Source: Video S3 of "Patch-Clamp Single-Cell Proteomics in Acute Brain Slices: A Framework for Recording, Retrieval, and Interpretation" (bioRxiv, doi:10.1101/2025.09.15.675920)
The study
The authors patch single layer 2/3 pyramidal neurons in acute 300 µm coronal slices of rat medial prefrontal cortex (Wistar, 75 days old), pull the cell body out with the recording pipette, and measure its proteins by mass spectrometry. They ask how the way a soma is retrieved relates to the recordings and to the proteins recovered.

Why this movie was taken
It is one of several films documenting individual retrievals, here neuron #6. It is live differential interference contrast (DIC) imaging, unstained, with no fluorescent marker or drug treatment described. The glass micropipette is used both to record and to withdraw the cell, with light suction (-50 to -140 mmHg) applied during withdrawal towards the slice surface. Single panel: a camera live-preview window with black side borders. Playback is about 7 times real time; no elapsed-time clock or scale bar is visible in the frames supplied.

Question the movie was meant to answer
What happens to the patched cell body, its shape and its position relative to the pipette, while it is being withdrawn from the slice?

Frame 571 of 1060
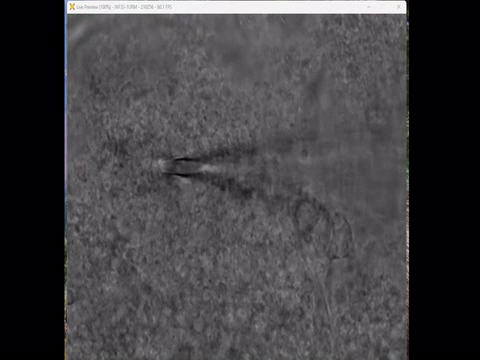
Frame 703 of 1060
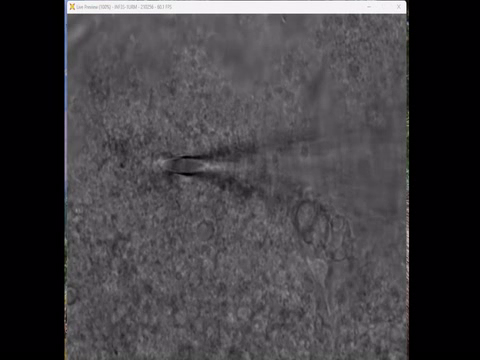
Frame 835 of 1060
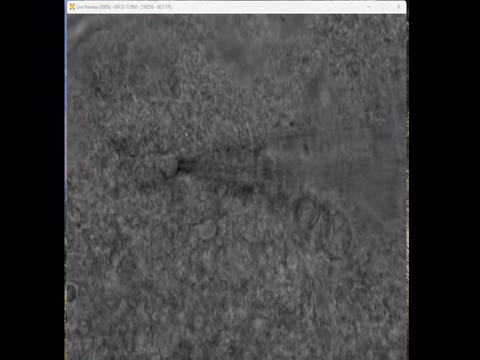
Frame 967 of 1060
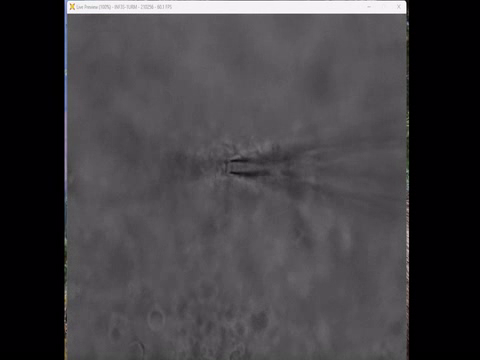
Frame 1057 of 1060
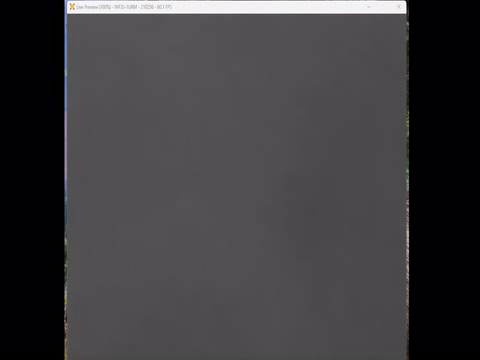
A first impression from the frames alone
A smooth, round-backed plug sits in the lumen after the soma disappears. Seen: at frame 996 a smooth area fills the lumen and ends in a crisp curved edge that bulges toward the shaft, with brighter, more textured material behind. The shaft cut at frame 61, before the lift, lacks such a crisp line. Inference: a bulge toward the suction side fits a membrane-bound body drawn inward, such as an aspirated soma remnant, nucleus or resealed vesicle. If so, 'partial recovery' could mean that a largely coherent body moved inside, and was not simply lysed. A fluid interface or optics of the glass cone remain possible.

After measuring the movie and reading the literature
Vanished cell body sits inside the pipette
In one neuron, as the cell body disappears from the mouth of the glass pipette, a smooth round-backed body appears inside the tip, stays in place when the focus changes and travels with the glass, so some of the cell was probably swallowed rather than lost.

Neuron #6 was being pulled from a rat cortical slice on its recording pipette. The rounded body outside the mouth is visible until about frame 911, small at 931 and gone by 947-963. What became of it?

Once the pipette clears the slice, a smooth area fills its tip and ends in a crisp line with rougher material behind, seen in five clear frames; its bulge toward the shaft is measurable in two.

The evidence against a real object comes first. A steep step in brightness is present in the same lumen long before the lift, with a median gradient of 10.2 grey levels per pixel, above the final 8-9. Sharpness therefore proves nothing. No empty pipette under suction and no dye image exist.

The useful test is focus. Between 969 and 997 the in-focus part of the wall shifts by 42 pixels, and the final line by at most 10: slope 0.06 +/- 0.05 in a restricted window, 0.15 +/- 0.07 unrestricted. The same measurement on views without a deep plug gives slopes of 0.59 to 1.45, including this pipette during its hold and the pipettes of Videos S1 and S2. So the measurement does detect focus-following lines, and the final one is different. The line then keeps about 77 pixels from the mouth while the pipette crosses the field (tip by eye). It is a boundary fixed in the glass.

By inference, a coherent remnant of the soma was swallowed and lodged (about 80%). Whether it has a membrane, is a nucleus or is gelled cytoplasm is untested. This rests on one neuron: a fixed edge was found in 0 of 3 other movies. In Video S2, bodies also enter the lumen, but their edge moves (slope 0.85). Gradual swallowing is a weak lead, because most of the early steps follow the focus.

The paper already says that the contents of #6 were partly aspirated and that #7 entered the electrode, but no text or figure opened describes the plug; its aspirated example focuses on the mouth. Nuclei corking a pipette (PMC7757288) and neurons aspirated whole for proteomics (PMC11304297) are known, so the biology is ordinary. What remains is practical: with the mouth in focus at 1003 the plug is hardly visible, so a tip image alone could understate what was recovered. That is shown for one retrieval only.

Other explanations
(a) Optics of the glass cone: about 6%. For: the earlier steps in the same pipette are as steep (median 10.2) and partly follow the focus. Against: the final edge hardly follows it and lies deeper.
(b) Fluid interface: about 3%. Against: a miscible boundary should blur by diffusion (established physics, inference), yet the edge persists to 1023.
(c) Debris or neuropil rather than neuron #6: about 11%. For: granular material around the tip at 957-965. Against: the plug is smooth and appears as the soma leaves.
(d) Within the leading explanation: nucleus, resealed remnant or gelled cytoplasm cannot be separated; nucleus perhaps 30%, untested.

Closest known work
Nearest: PMC7757288 (opened, matched passages): cell contents drawn into the pipette and the nucleus 'corking' its tip during Patch-seq. Same: cell part plugs the tip under suction. Differs: deliberate, at the mouth, seal kept, RNA. 
PMC8428855 (opened, matched passages): nucleus pulled out with resealing membrane; it stays at the tip. 
PMC11304297 (opened, matched passages): whole cultured neurons aspirated into the pipette for proteomics; no lumen imaging in passages read. 
PMC12458218 is an earlier version of the source preprint, seen only in search listings.
Left as new: only a focus-sweep demonstration, in one neuron, that a retrieval called partial aspiration left a bounded body deep in the lumen. Searches 17-19, 26, 27, 33 found no such measurement.

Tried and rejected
First zoom failed through colour scaling and was redone. Unrestricted regressions in textured slice were unusable; windowed reruns are in a check, where 361-367 gave a meaningless 3.38 (feature jump). Edge sharpness was dropped as a distinguishing sign because earlier steps are as steep. Curvature fits at 971, 985 and 999 were not used. Stepwise ingestion was lowered after a check. Empty-pipette control and dyes cannot be run here. No micrometre values: no scale bar.

